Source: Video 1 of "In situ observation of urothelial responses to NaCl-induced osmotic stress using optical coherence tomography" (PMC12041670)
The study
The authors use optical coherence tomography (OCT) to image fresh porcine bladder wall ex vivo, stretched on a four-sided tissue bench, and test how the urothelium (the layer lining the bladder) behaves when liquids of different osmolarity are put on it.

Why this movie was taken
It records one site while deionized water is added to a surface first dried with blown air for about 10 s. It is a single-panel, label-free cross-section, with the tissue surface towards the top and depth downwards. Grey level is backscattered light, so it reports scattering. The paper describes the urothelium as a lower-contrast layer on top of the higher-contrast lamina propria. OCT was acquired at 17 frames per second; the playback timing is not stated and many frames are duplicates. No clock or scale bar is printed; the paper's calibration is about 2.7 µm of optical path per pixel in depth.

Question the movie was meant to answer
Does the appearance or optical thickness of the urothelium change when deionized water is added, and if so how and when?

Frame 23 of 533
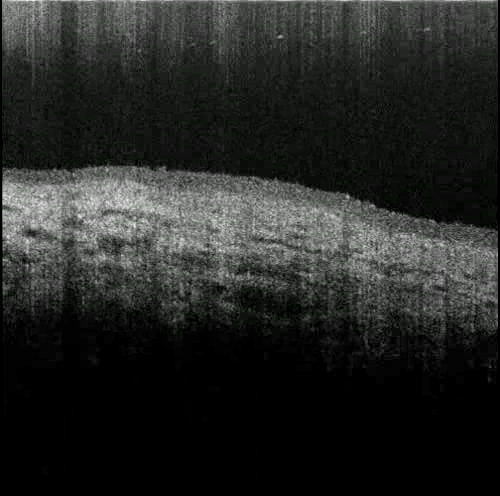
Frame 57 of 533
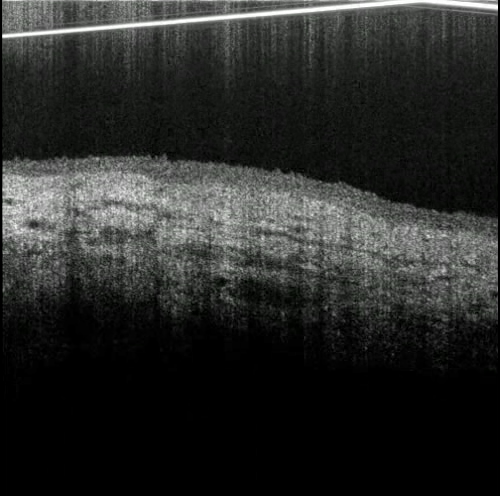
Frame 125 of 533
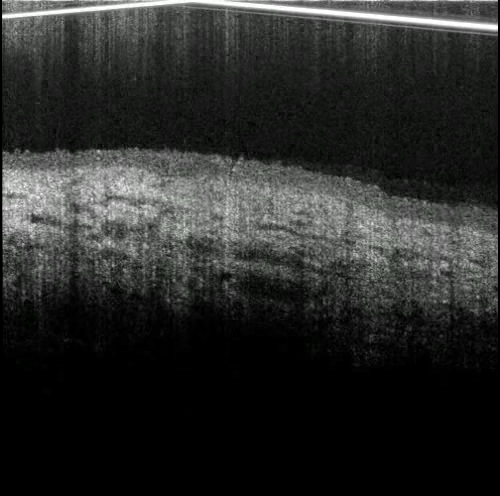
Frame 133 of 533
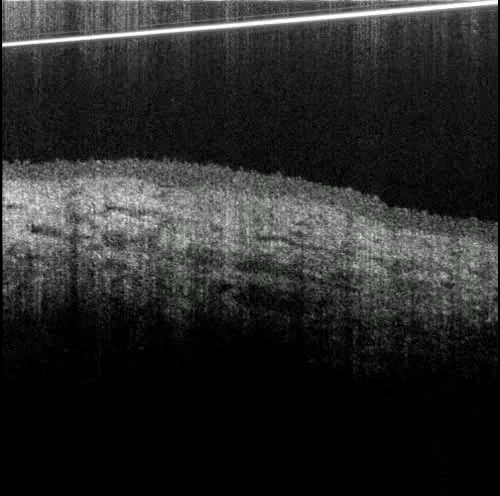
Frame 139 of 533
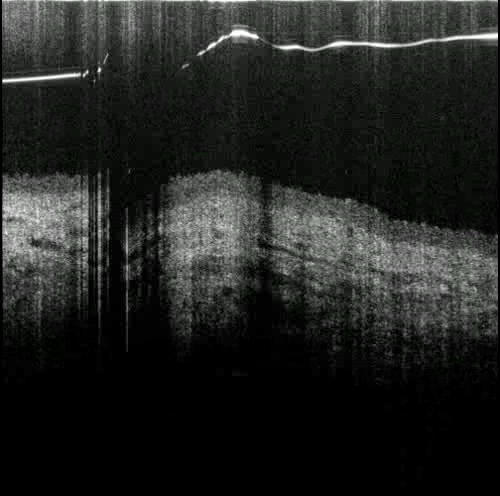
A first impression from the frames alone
Slow, decelerating thickening of the weakly scattering urothelial band under deionized water. Seen: the notes measure the crest band at about 16 pixels dry, 18 by frame 57, 20 by frame 125 and 24-25 at the end. The tissue surface repeatedly rises more than tracked lamina propria gaps. Known: a hypo-osmotic bath should drive water into cells at a rate limited by the apical barrier, and added water above the tissue shifts all layers without widening one. Inference: gradual osmotic swelling is the leading explanation. The falling rate could reflect a weakening gradient, mechanical limits or volume regulation. Rehydration after air-drying could contribute, and a change in refractive index also affects optical thickness.

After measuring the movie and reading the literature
Bladder lining slowly thickens under pure water
After pure water covers one air-dried piece of pig bladder, the thin lining gains roughly two thirds in optical thickness while the tissue just beneath it changes little, which is the effect the authors filmed and reported.

What is missing comes first. This is one site in one movie. There is no movie of saline on dried tissue, of water on undried tissue, or of a return to isotonic liquid, so the cause cannot be tested here.

The observation itself is real. The weakly scattering band thickens in 6 of 6 lateral bands, by 39-81% from the dry frames (mean 66%) and by 39-70% counted from frames already under water. Nine boundary settings all give growth. At the paper's five columns I get 61-72%, above its reported 52%, probably because boundaries and frames differ.

Two checks changed my account. First, the tissue drifts sideways by about 12 pixels during the movie; my earlier estimate of under 3 was wrong. The same lamina propria pattern is followed throughout, and moving the measured bands with the drift leaves the growth intact, but drift out of the plane cannot be measured. Second, in the salt movie the same thickness measure rises for a time as contrast collapses. Here the brightness ratio of the two layers stays similar after wetting, so this should be a small effect.

The lamina propria beneath serves as an internal comparison. Its base-to-gap distance is flat in 2 of 3 strips and grows 5% in the third, where the urothelium grows 63%. Added water or stage movement therefore cannot explain the widening.

"Decelerating" needs narrowing. Growth is slower late than early on average, but speeds up in 4 of 6 bands before frame 122, and the fall coincides with a second addition of liquid. Bands then disagree, and a square-root curve fits as well as an exponential in 2 of 6. No mechanism can be read from the shape.

Water uptake is the best explanation. Osmotic swelling and recovery from drying remain nearly level. Continued growth under water favours osmosis. The paper's Fig. 4 speaks against a large purely osmotic effect: deionized water and saline give the same thickness in seven tissues, unless reversal is slow.

The thickening is the paper's own result for this movie (Fig. 3 and text), already debated in a letter and reply. Only the unplotted time course and the lamina propria comparison are added. A rough estimate suggests an intact barrier would need tens of minutes for this uptake; without timing that stays a lead. Interest is low.

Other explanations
Rehydration after drying: about 40% as main cause; for: dried baseline, Fig. 4 DI equals saline; against: growth long after wetting. Not excluded.
Plane drift: about 8% as main cause. For: real 12 px lateral drift, slow, in step with the thickening, and falling pattern correlation; an out-of-plane part cannot be measured. Against: same LP structures followed throughout, 6 of 6 bands thicken, and 12 px shifts in plane change thickness by only up to about 2 px against 7-16 px of growth.
Contrast/boundary artefact: under 5% as main cause; 9 threshold settings all give growth, but Video 2 shows the risk.
Refractive index: under 3%; hydration lowers the index and would reduce optical thickness (established knowledge).
Added water path or stage movement: under 2%; moves all layers, LP interval flat in 2 of 3 strips and +5% in the third.

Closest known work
PMC12041670 (source, opened) is nearest: same movie, same thickening, end points only. Left as new: the time course and the LP comparison, both descriptive.
PMC12949945 (letter, opened): calls the result an ex vivo artefact, disputes the osmotic gradient, mentions kinetics; no new data.
PMC12950897 (reply, opened): defends osmotic swelling on a timescale of seconds; no time course or saline-on-dried control.
PMC3454431 (passages opened): cultured human urothelium, osmotic water permeability 13.3e-5 cm/s; flux, not thickness.
PMC8363479 (passages opened): OCT speckle dynamics of porcine urothelium; no osmotic thickening in the passages read.
PMC5745104 (abstract passage opened): corneal de-swelling by OCT; different tissue and direction.

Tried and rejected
Phase-correlation drift estimate of under 3 px: wrong; direct template matching gives about 12 px. Cumulative block tracking: inconsistent between adjacent depths, discarded, so its long-lag speckle correlations are not used either. Video 2 thickness after salt: metric fails. Speckle as a clock: no usable value in the passages read. Duplicate frames: none found by difference, since compression noise hides them. A check was a syntax error.

